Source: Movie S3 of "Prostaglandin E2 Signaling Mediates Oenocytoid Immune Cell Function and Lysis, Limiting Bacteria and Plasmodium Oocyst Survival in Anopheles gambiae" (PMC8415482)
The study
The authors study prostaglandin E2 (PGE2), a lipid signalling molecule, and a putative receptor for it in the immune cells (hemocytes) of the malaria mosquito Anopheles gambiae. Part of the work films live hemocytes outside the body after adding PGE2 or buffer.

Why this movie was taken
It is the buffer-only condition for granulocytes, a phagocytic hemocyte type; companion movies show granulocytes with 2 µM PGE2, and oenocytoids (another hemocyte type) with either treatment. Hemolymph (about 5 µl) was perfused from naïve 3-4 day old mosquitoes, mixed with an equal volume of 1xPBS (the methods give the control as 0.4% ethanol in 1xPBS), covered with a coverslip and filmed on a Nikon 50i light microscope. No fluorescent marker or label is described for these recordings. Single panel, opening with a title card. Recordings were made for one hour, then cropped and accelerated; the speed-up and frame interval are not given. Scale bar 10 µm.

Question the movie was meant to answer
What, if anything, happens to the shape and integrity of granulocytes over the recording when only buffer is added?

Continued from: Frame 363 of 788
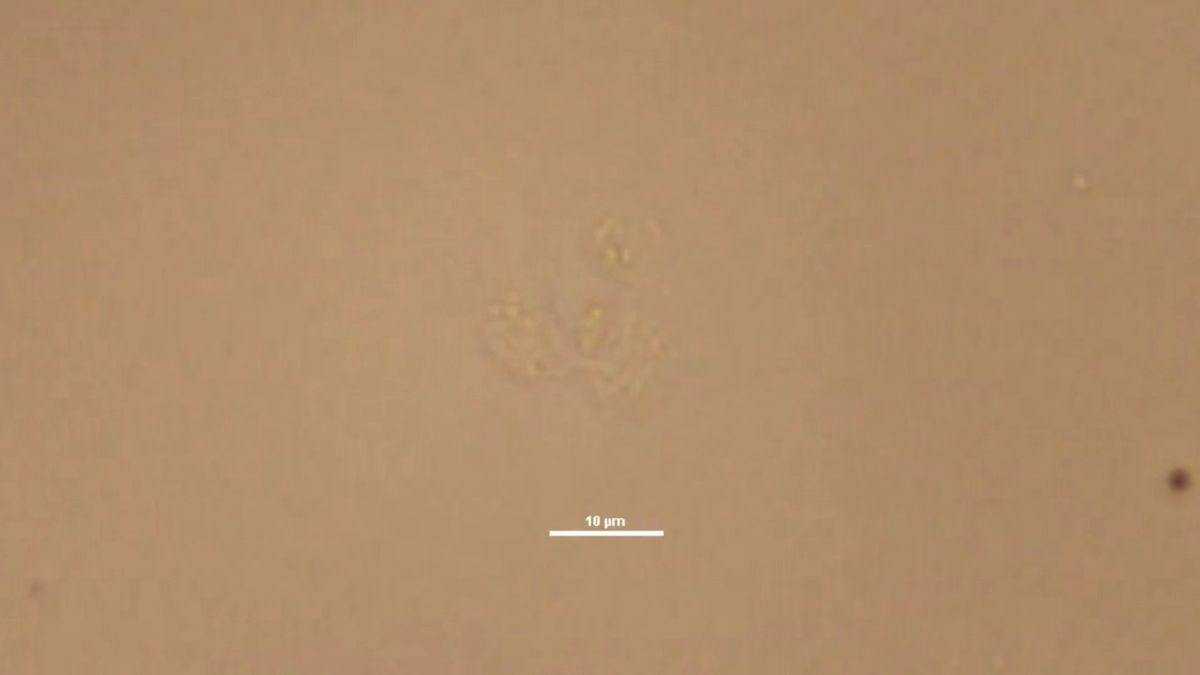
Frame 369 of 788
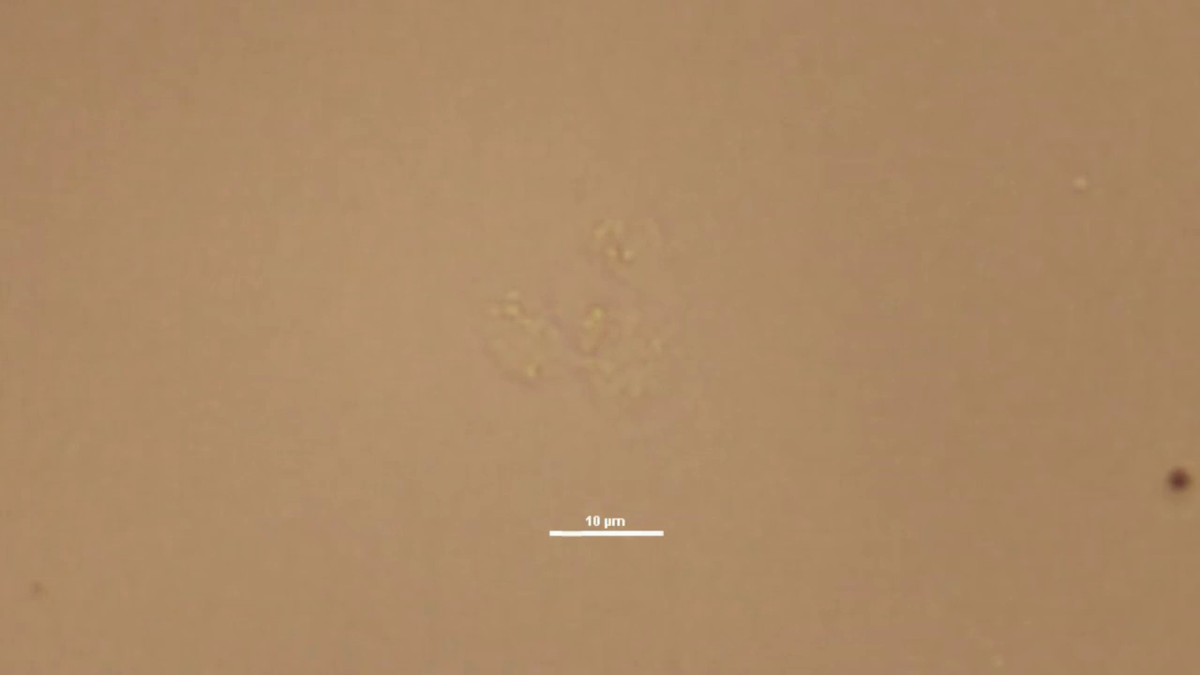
The granulocyte does not measurably spread, retract or lose contents over these few frames. Its left lobe, central inclusion, right lower lobe and upper cluster keep their spacing, and the brightest granules stay put, so adhesion or a remaining cortex or gel still holds them.

The finer texture inside both lower lobes softens while their larger granules remain visible. The field brightness flickers and ends lower over the same frames, so this is weak evidence of further thinning or leakage. The faint line along the cleft, and a short one below the upper cluster, survive the dimming, so brighter exposure alone does not create them. They may be margins or folds of thin cytoplasm, but in these frames they do not close into a traceable membrane. In buffer there is still no bleb or burst, and nothing here reports whether the membrane is sealed.

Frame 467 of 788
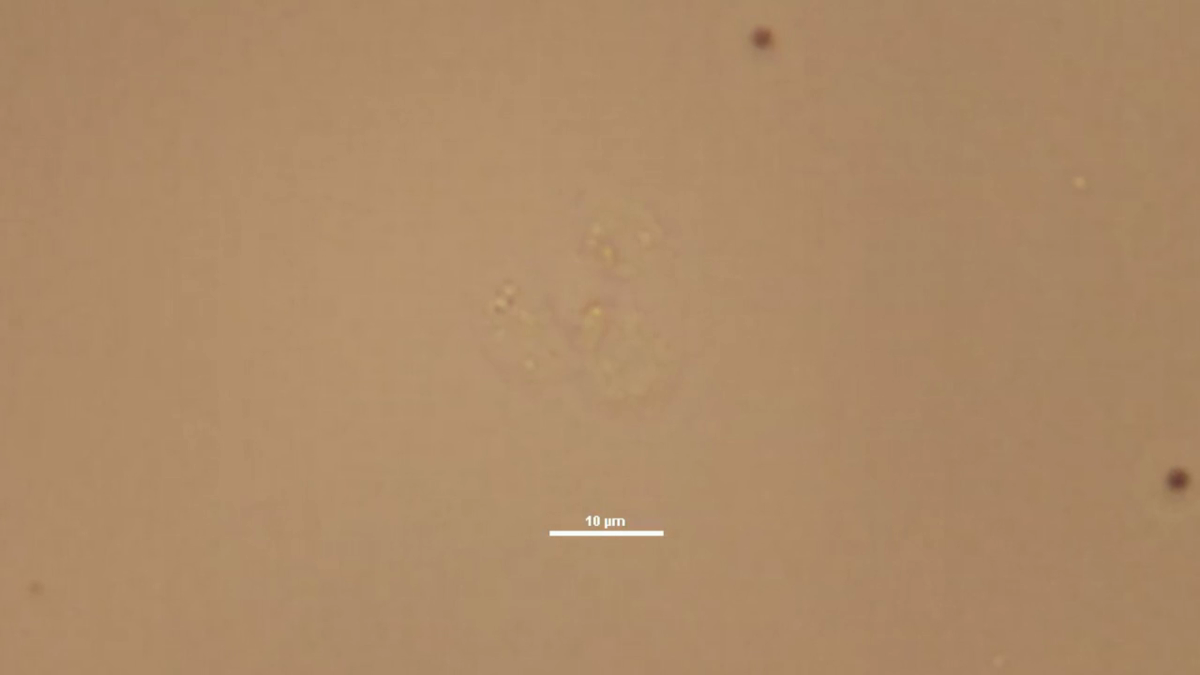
One of the granulocyte's granules leaves its cluster and travels along the inside of the upper lobe. Between about frames 380 and 410 it separates from the upper cluster and crosses roughly 2 µm to the lobe's outer side. It then moves about 2.5 µm up along that side, while its old neighbours stay within about 1 µm. It keeps just inside the lobe's faint curved border, so a membrane or cortex probably still confines it. Slow, persistent movement along an edge fits motor-driven transport or cytoplasmic flow in a living cell better than free jitter, but one granule's path cannot exclude Brownian motion in softened cytoplasm.

The rest of the cell is nearly still. A faint curved margin sweeps beneath the right lobe and up its outer side, with a granule-poor rim about 2-3 µm wide inside it, as expected of a thin lamella around a thicker granular body. The lower lobes lose much of their fine granular texture, leaving a few bright granules at the far end of the left lobe and the central inclusion in its place. Focus may hide some granules, so their loss cannot be claimed. No burst or outward dispersal is visible in buffer.

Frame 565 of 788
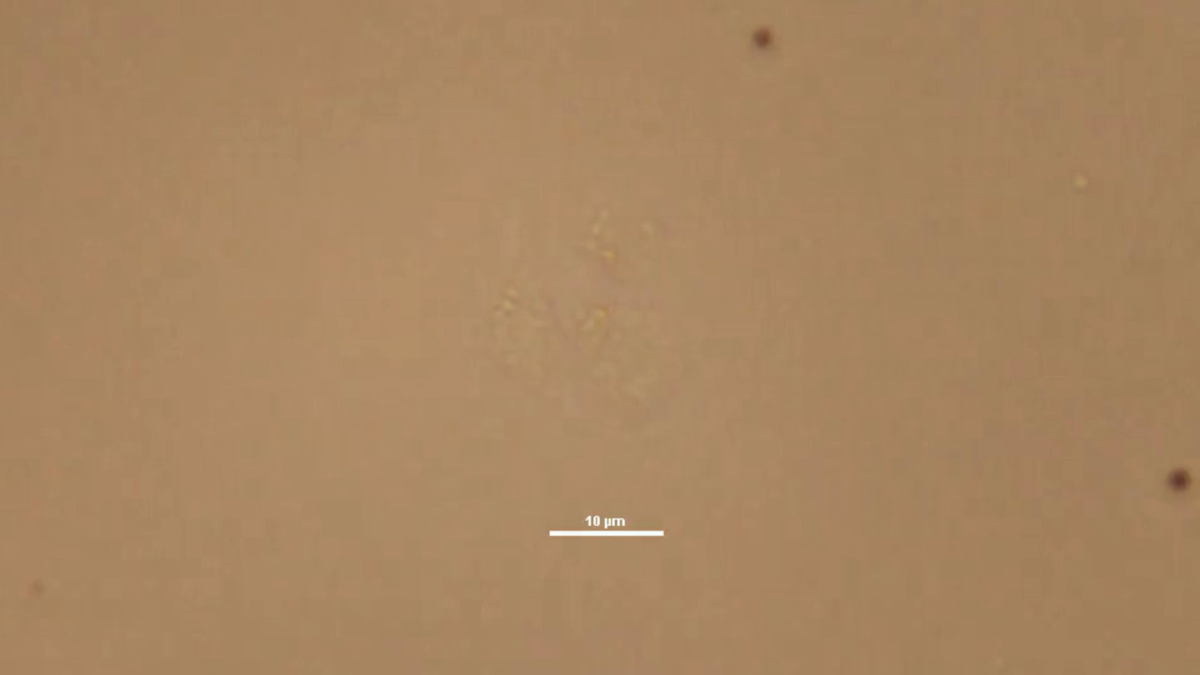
The granulocyte holds its three-part layout in buffer and has nearly stopped spreading; the thin margin beneath its right lobe advances by only about 0.3 µm, close to the limit of measurement. Fine granular texture returns to the lower lobes early on and then sharpens and softens again, so the texture I found missing in the last note had been at least partly out of focus rather than lost.

The central inclusion stays beside the cleft, and from about frame 540 two bright beads can be made out in its upper part. In the upper lobe, the granule that left the cluster slows, staying within about 1 µm of its last position, and its old neighbours still form a loose group. Confinement thus persists, probably by the remaining cortex, a cytoplasmic gel or adhesion to the glass.

The margin still curves beneath the right lobe, although it is barely traceable in the final frames, so a sealed membrane stays unproven. No bleb, burst or outward scattering of granules is visible.

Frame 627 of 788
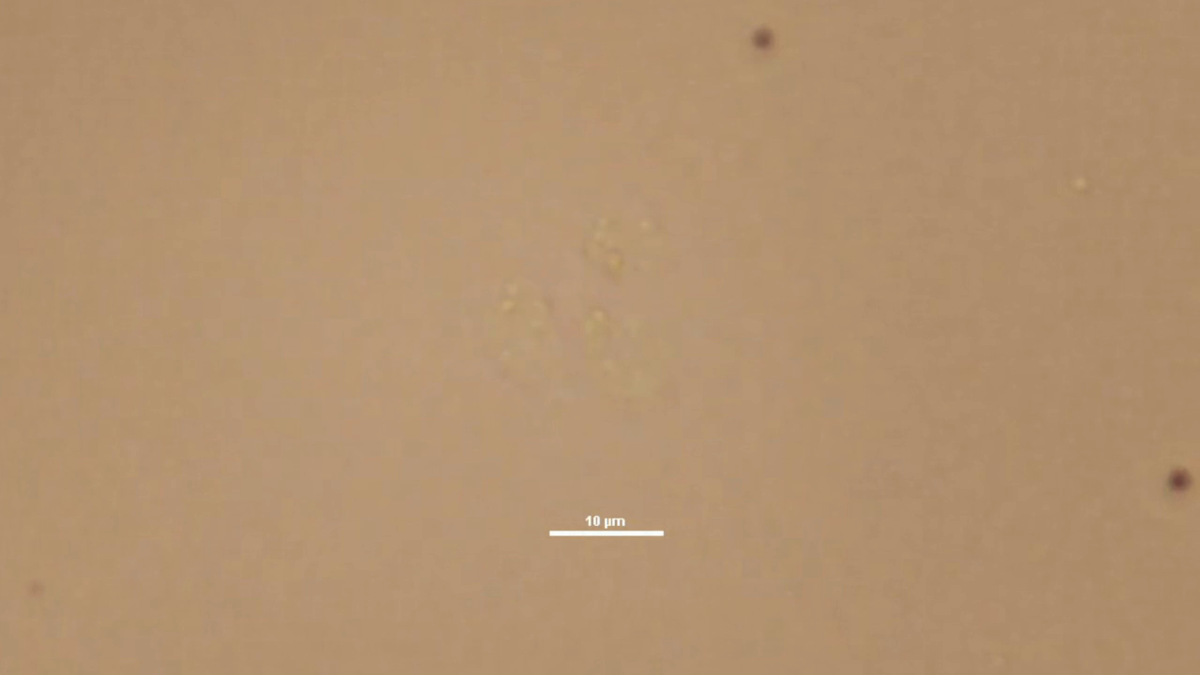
The granulocyte keeps its three granule groups in place in buffer, with no measurable spreading, retraction or loss of contents. Faint curved margins show around the lobes midway, the clearest lying just outside the right lobe's granules. They return in the same position several times before fading from single views by the end. A border that stays put while focus changes suggests that a thin rim of cytoplasm or remaining cortex persists. A leaky cell can also keep such an outline, so this does not show that the membrane is sealed.

The granules end as rounder beads. The outlying upper granule stays near its last position, and a second, fainter bead now stands apart below it. The area between the three groups looks nearly free of granules; it could be a nucleus that excludes them, or thin cytoplasm between the lobes. Focus and brightness vary throughout, so the beading and the final pallor need not be cellular changes. No bleb, burst or scattering appears.

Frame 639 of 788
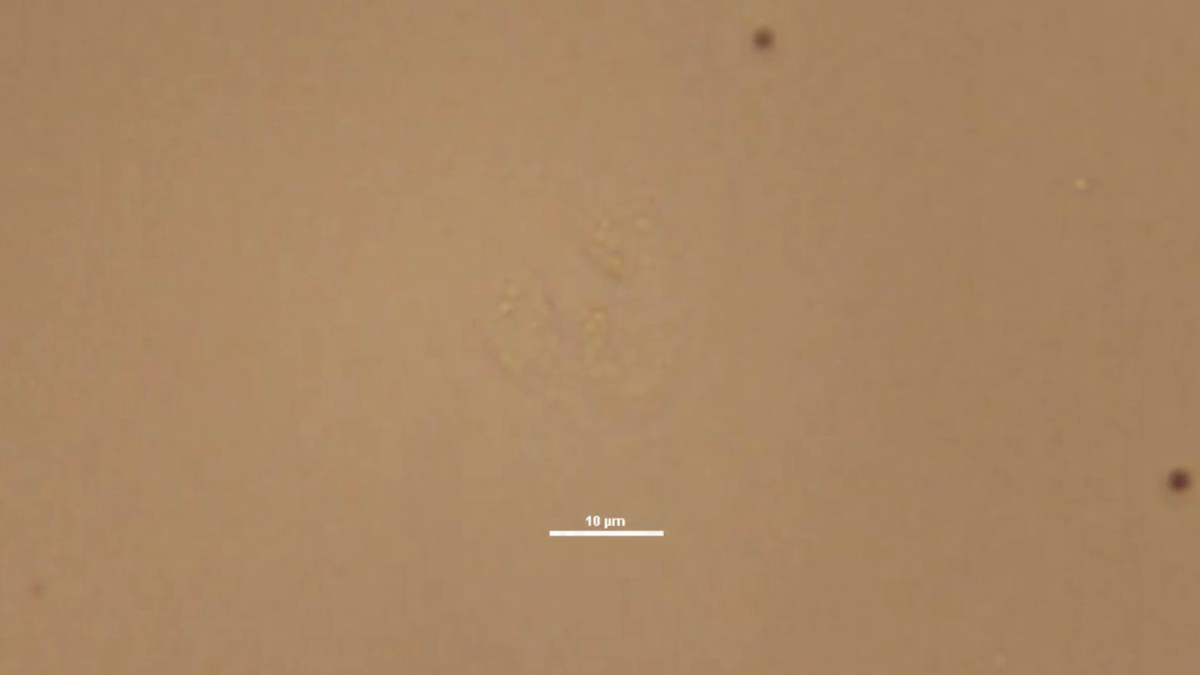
The granulocyte does not measurably spread, retract or lose contents here, but its outer margin becomes easier to see. Both lower lobes, the central inclusion and the upper cluster keep their positions, and the outlying upper granule shifts by less than about 0.5 µm, so the granules are still being held in place.

A faint curved line ends up outside the left lobe's granules, and an interrupted one lies about 2-3 µm below those of the right lobe. Together they hint at a single margin passing beneath both lobes, with a granule-poor rim inside it. A flattened granulocyte could keep such a rim as thin peripheral cytoplasm, from which granules are largely excluded; a swollen or leaky cell with a persisting membrane or cortex could look similar.

Granule texture and edge lines sharpen and soften as brightness varies, so focus or exposure probably reveals this border rather than the cell building it now. No bleb, rupture or scattering appears in buffer, although the margin is too broken to show a sealed membrane.

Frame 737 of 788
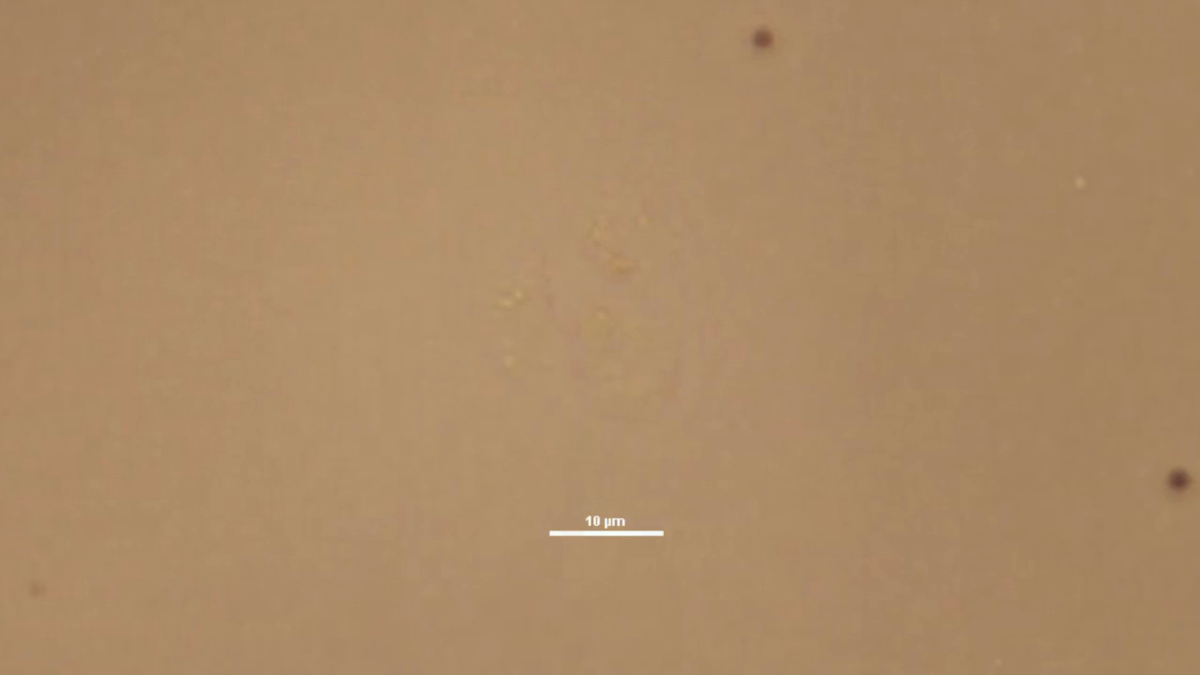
The granulocyte still holds its three granule groups in buffer, with no measurable spreading, retraction or loss of contents. The outlying upper granule and the brightest granules at the far end of the left lobe stay within about 1 µm of their earlier positions, so adhesion, a remaining cortex or a cytoplasmic gel probably still retains them.

The outer margin curves beneath the right lobe's granules, rises along its outer side and fades as it nears the upper lobe. On the other side it dips in at the cleft and meets the left lobe's lower border. This supports the margin beneath both lobes that I suggested last time, indented where the cleft reaches it. The lobes are then probably granular, thicker parts of one flattened cell with a thin rim, although closely apposed cells pressed together could share such an outline.

Fine texture and the central inclusion end fainter, but contrast has come and gone throughout, so focus may explain this. No bleb or burst appears, and a sealed membrane remains unproven.

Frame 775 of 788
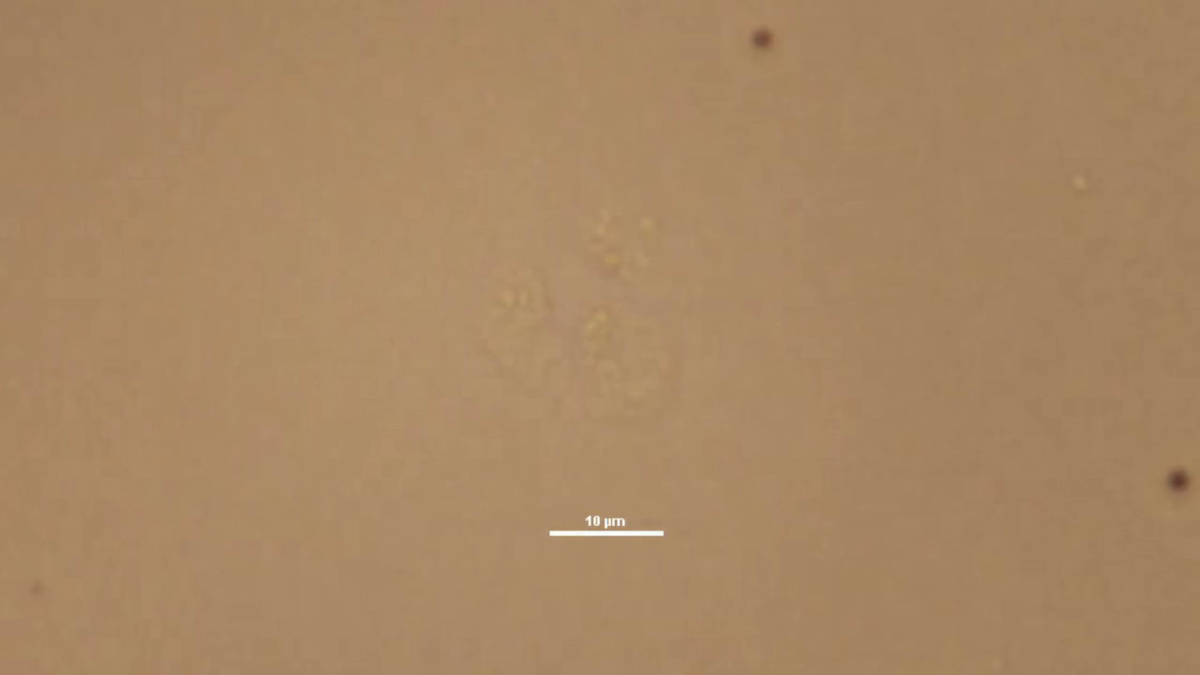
The granulocyte ends this stretch with its three granule groups still in place in buffer, and their contents have not dispersed. Granules in the lower lobes and the beaded central inclusion become distinct again almost at once, then soften and sharpen repeatedly. The fading I noted last time was therefore mostly focus, not loss of material. The outlying upper granule stays within about 0.5 µm, while its neighbours appear rearranged by roughly 1 µm. That fits small confined movements, or focus picking out different granules.

The left lobe's margin returns, ragged along its outer side, and the curved margin beneath the right lobe remains, meeting it at the cleft. The granule-free gap between the lobes is therefore probably thin cytoplasm or a fold rather than open space, though apposed cells cannot be excluded.

Over the recording, buffer alone accompanied a change from an angular, refractile cell about 14 µm across to a pale, flattened one about 19-20 µm across, without a visible burst. Gradual widening in several directions, with a granule-poor rim that then holds its position, makes spreading the likeliest reading. Some slow swelling or leakage could still contribute, so a sealed membrane cannot be claimed.

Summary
Granulocytes are adhesive phagocytes: actin pushes their edges over a surface, while cortex and membrane retain their granules. The movie carries no clock; its PGE2 companion, with the same number of frames, has one running at about 4.2 s per frame, so this recording probably spans about 50 minutes. At first view the cell was angular, refractile, about 14 µm across and probably attached to the glass. Its dark rim then faded part by part (frames 73-157): the concave margin and its corner first, the upper lobe next, the lower lobe last. As it faded, the cell widened in several directions. The upper cluster and the granules at the left lobe's tip moved outward by several µm, and a thin margin advanced beneath and beside the right lobe until a granule-poor rim 2-3 µm wide surrounded it. The enclosed area grew very roughly from 90 µm² to 130 µm² at frame 147, about 200 µm² by frames 300-330 and about 230 µm² at the end. Advance slowed after about frame 361 and had largely stopped by about frame 561. Three granule groups kept their places, with small confined movements, while contrast came and went with focus. Thinning by spreading best explains the widening and the pallor together, though no actin or viability marker tests this.

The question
The movie answers this mostly. With buffer alone, the granulocyte changed shape, from an angular, refractile body (frame 49) to pale, rounded granular lobes (frames 147-159), then to a broader, flattened cell with three granule groups (frames 361, 565 and 775). No bleb, burst or scattering of granules was visible, so gross contents were retained. Rupture is recognisable in such films: the oenocytoid given PGE2 in the companion Movie S2 loses its rim and has its contents clump within a few frames, whereas here the fading took about a hundred. Membrane integrity remains unresolved, because nothing reports leakage. Shape change here cannot be due to added PGE2. In the PGE2 companion for granulocytes (Movie S4), a spindle-shaped cell also lost rim contrast and did not burst, so fading is not specific to either treatment. These are single cells, so no difference between treatments can be claimed.

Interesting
1. The central inclusion, about 4 µm long, already has bright points at its ends at frames 147-157; it later stands more upright with one bright bead (frames 361-443), then shows two beads in its upper part (from about frame 541). A vacuole or engulfed item may be breaking up, or a fold relaxing. Confidence in the altered appearance is moderate, in its cause low; focus contributes. Z-stacks with a lysosomal dye would test this.

2. The three granule groups move apart, yet a faint margin runs beneath both lower lobes, indented at the cleft, and up toward the upper lobe. This favours one spread cell with thick granular regions joined by a thin sheet over separate fragments. Confidence is moderate for the margin beneath the lobes and low for its link to the upper lobe; closely apposed cells remain possible. Membrane and nuclear dyes would count the bodies and show any bridges.

3. One granule leaves the upper cluster around frames 380-410, crosses about 2 µm to the lobe's outer side, moves about 2.5 µm along it by frame 467, then slows and stays there. Motor transport or cytoplasmic flow in a living cell could do this, as could Brownian motion in softened cytoplasm. Confidence in the path and confinement is moderate, in mechanism low. Fast granule tracking with and without cytoskeletal inhibitors, plus a viability dye, would distinguish these.

